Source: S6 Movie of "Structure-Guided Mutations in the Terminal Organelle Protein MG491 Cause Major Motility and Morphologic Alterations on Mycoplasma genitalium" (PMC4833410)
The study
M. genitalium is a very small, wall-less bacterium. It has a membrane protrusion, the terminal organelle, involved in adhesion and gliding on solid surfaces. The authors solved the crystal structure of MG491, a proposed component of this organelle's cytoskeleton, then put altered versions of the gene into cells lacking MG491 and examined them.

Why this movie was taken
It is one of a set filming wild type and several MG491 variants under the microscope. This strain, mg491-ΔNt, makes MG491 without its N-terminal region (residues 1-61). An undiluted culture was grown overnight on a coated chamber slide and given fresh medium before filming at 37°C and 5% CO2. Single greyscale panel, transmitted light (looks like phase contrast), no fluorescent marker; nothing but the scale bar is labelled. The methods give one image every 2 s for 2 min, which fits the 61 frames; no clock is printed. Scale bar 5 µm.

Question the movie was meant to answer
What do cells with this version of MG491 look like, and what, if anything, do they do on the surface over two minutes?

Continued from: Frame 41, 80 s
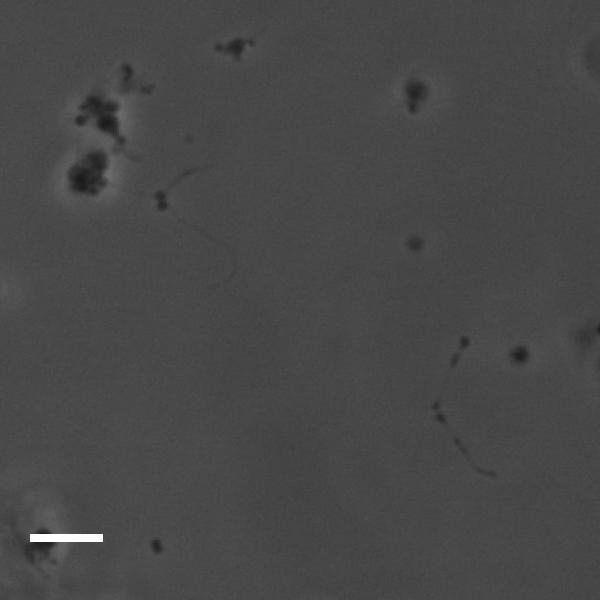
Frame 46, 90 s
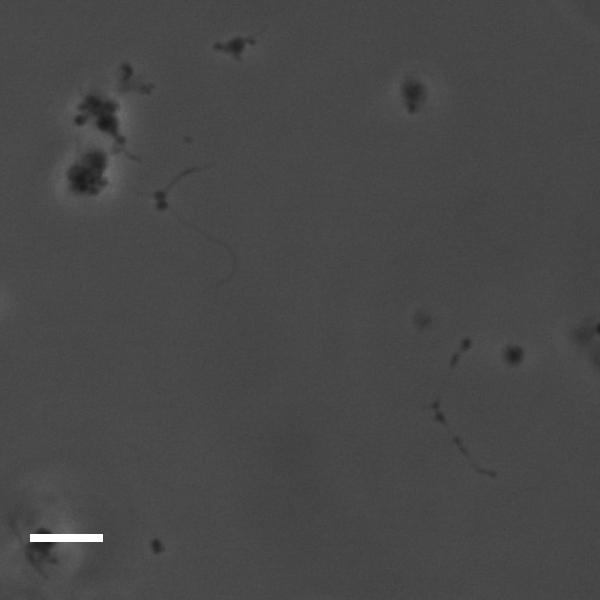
The round body beside the chain again behaves as if on a slack tether: between 80 and 82 s it springs back about 0.5 µm toward the chain, straight against its last outward step, then hovers within about 0.25 µm. This repeats the return seen after 36 s, and an instant reversal is not how wild-type gliders come back. In the wild-type movie a glider covers about 1.1 µm of curved path in 10 s; no attached cell here follows such a path. The isolated clump's bulk rocks by only 0.2-0.3 µm over its fixed tip, and the chain, packed clumps and small pairs keep their places and threads.

A tiny body near the far pair also stays fixed. Its image is about 0.5 µm across, no narrower than a single wild-type cell at this resolution, but only about half as dark, so it holds less material. A detached organelle is possible, but it shows none of the gliding known for those in P41 mutants; a small cell or fragment is equally possible.

The floating body, if still the same one, takes uneven steps of about 0.4-0.9 µm, one of about 3.6 µm, and a last one of 1.5 µm, a spread that diffusion alone can produce.

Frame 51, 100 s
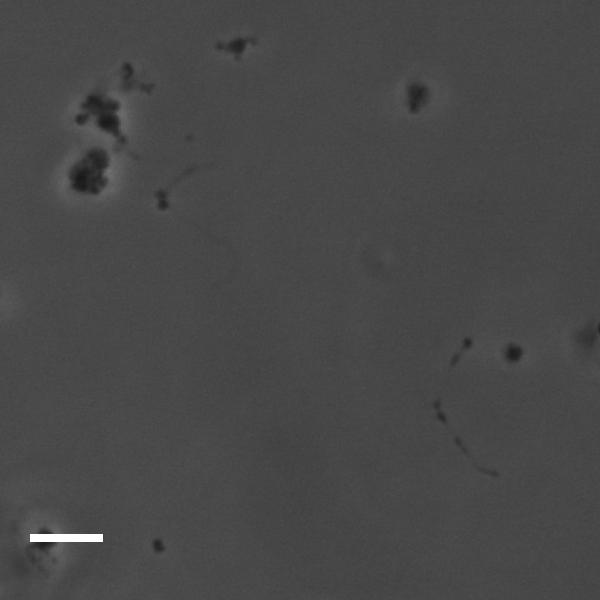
The attached cells still hold the glass without moving along it. Over these 10 s a wild-type glider would have covered 1-1.5 µm, yet the chain, packed clumps and small pairs shift together by only about 0.1 µm, probably stage drift. Adhesion thus persists without visible gliding, but this movie alone cannot say whether the organelle is missing, detached or simply inactive.

The round body beside the chain hovers within about 0.3 µm. The isolated clump's bulk settles about 0.3 µm toward its nearly fixed tip, mostly in the last 2 s, consistent with its hinge. The tiny body near the far pair still does not travel, which gives no support to its being a gliding detached organelle.

The far pair's threads fade while the packed clumps stay sharp, so focus has probably moved. What remains visible follows the earlier courses, with no sign of a cell pulling a thread longer.

The floating body, if still the same one, turns bright and then a faint ring, stepping about 1-3 µm in changing directions as diffusion allows.

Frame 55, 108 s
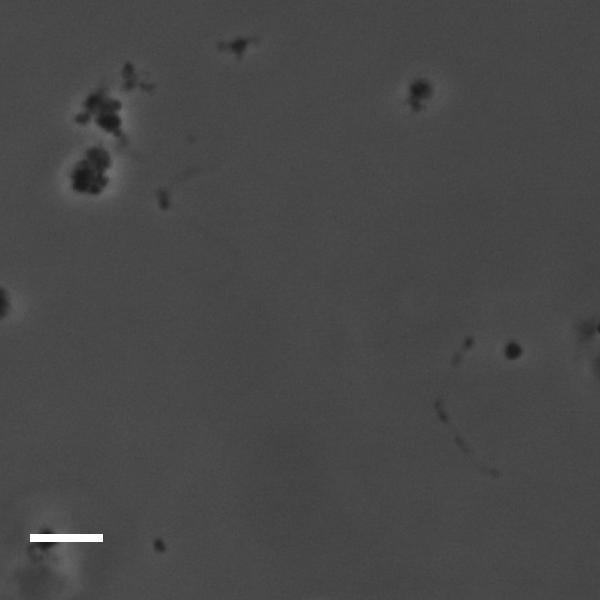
The attached cells still grip without gliding: over 8 s the chain, packed clumps and small pairs shift together by only about 0.1 µm, where wild-type gliders typically end 0.6-0.8 µm away. The loosely held bodies rock and return. The round body swings about 0.35 µm away from the chain in 2 s and comes back over the next 4 s, while the isolated clump's bulk swings about 0.4 µm sideways and returns over a tip that moves much less.

A focus shift adds support for the tether. As the chain, threads and tiny body blur together, the round body and the clump's bulk sharpen, so these two probably sit higher than the chain, hanging above the glass on small contacts where Brownian motion can rock them.

The floating body, if still the same one, moves on by up to about 3 µm in a step before becoming too faint to follow. A dark body swings in at the field's edge, at the same short stretch where one appeared around 10, 40 and 60 s. A free body would have wandered off by now, so this is probably a clump held just outside the field and rocking into view, a third loosely tethered body.

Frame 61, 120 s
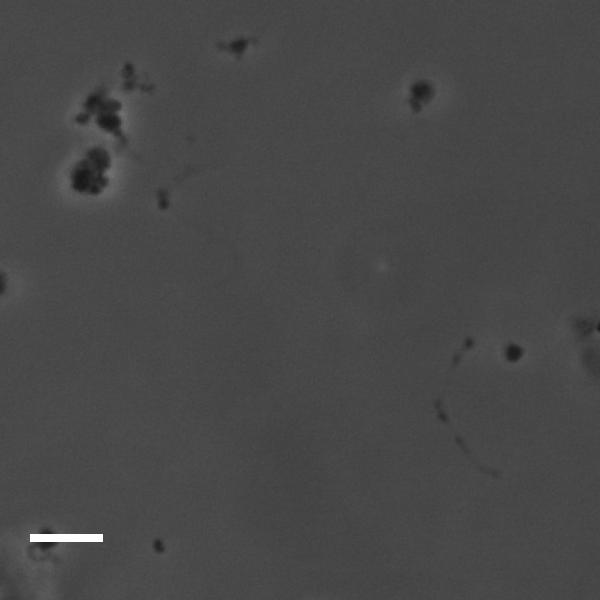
The movie ends with the cells still gripping the glass and none gliding convincingly. The packed clumps, chain and small pairs move by no more than about 0.1 µm over these 12 s, and the threads keep their courses. The round body moves about 0.3 µm away from the chain, hovers, and returns by 118 s, another tethered swing, while the isolated clump's bulk rocks by 0.2-0.3 µm over its tip. A faint floating body takes reversing steps of about 2 µm, so free motion continues.

Over two minutes a wild-type glider covers about 14-18 µm of path, though mostly in loops that leave it within a micrometre or two of its start. Position alone therefore proves little for the two mobile bodies here; their constant reversals, in place of smooth turning, are what speak against gliding. The fixed cells trace no path at all. MG491 without residues 1-61 thus leaves the cells that remain on this glass adherent but unable to glide visibly. They are few: about 20 bodies, many of them clumps, against about 170 mostly separate ones in the wild-type movie, so weak adhesion or poor growth may accompany the defect. The missing region may help couple the organelle to the cell, or the shortened protein may be unstable. The threads and clumps suggest poor separation, but no organelle can be identified, and one field lasting two minutes would miss rare gliding.

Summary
*M. genitalium* normally glides with its terminal organelle in front: surface adhesins grip the substrate, and the internal cytoskeleton is needed for movement. Here, cells making MG491 without residues 1-61 grip the glass but do not visibly travel. From 0 to 120 s the packed clumps, the beaded chain and the far pair keep their places to within 0.2-0.3 µm, almost all of it shared drift. In the wild-type movie of the same study about 60% of tracked bodies glide, at about 0.11 µm/s and mostly in loops about 1 µm wide; published values are 94% motile and 0.15 µm/s (PMC2759538).

Loosely held bodies move without gliding. The round body beside the chain jumps away at 36 s and 80 s and reverses by 40 s and 82 s, probably on a slack tether. The isolated clump rocks about a narrow tip, most clearly at 40-48 s. A clump at the field's edge keeps swinging into the same place (10, 40, 60 and 108 s). The pair near the scale bar pivots until 20 s, then stays still, as if it gained a second contact. A free body wanders by diffusion throughout. Threads stay on the same courses, sharpest at 20 and 76-90 s and faint at 40 and 120 s as focus shifts.

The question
The movie answers partly. It shows small rounded bodies, alone, in pairs, in packed clumps or strung along threads, about 20 in the field against about 170, mostly separate, in the wild-type movie. The attached bodies stay put or rock, and none glides convincingly: the frames at 0, 20, 40, 76 and 120 s show the same clumps, chain and pairs in place. Returning to the start is not itself evidence against gliding, since wild-type cells loop back too. The difference is in the steps: wild-type gliders keep a heading that turns about 30° every 2 s, whereas the round body and the isolated clump reverse from step to step. The movie cannot show whether organelles are missing, detached or inactive, or whether the shortened protein is stable. Few bodies are isolated, so rare gliders could be missed. The low number may reflect weak adhesion, poor growth or the chosen field; non-adherent *M. genitalium* mutants are non-motile and grow as large aggregates (PMC8475190), so partial loss of adhesion is a real alternative. Adhesion tests, cell counts and protein levels are needed.

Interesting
1. Long threads connect bodies and neither lengthen nor break. A faint strand bridges the chain's upper gap from the first frames (clear again at 76 s), and another seems to run from the far pair toward a clump. They may be membrane left by incomplete separation, or drawn out by earlier movement. I am fairly confident they persist, but unsure of their origin. Membrane dye, electron microscopy and filming from inoculation would test this.

2. Contacts seem to differ in strength. The isolated clump hangs from one small contact for two minutes (clearest at 40-48 s), whereas the pair near the scale bar loses its freedom to pivot after 20 s. Perhaps one cell's adhesins, possibly at an organelle, hold the whole clump, and the pair's second cell adds a grip. I am fairly confident of the hinge and of the change at 20 s; the molecular basis is a guess. Total internal reflection imaging with labelled P140/P110 adhesins could locate the contacts, and measured flow their strength.

3. A tiny body, about 0.5 µm across and half as dark as a wild-type cell, stays near the far pair (90 s). It could be a detached organelle that cannot glide, a fragment or a small cell. In the movie of another variant, F157A-F158A, the authors mark minute cells without DNA stain, some motile and one not, so lack of movement does not decide. My confidence is low. A fluorescently tagged organelle protein plus a DNA stain would distinguish these.

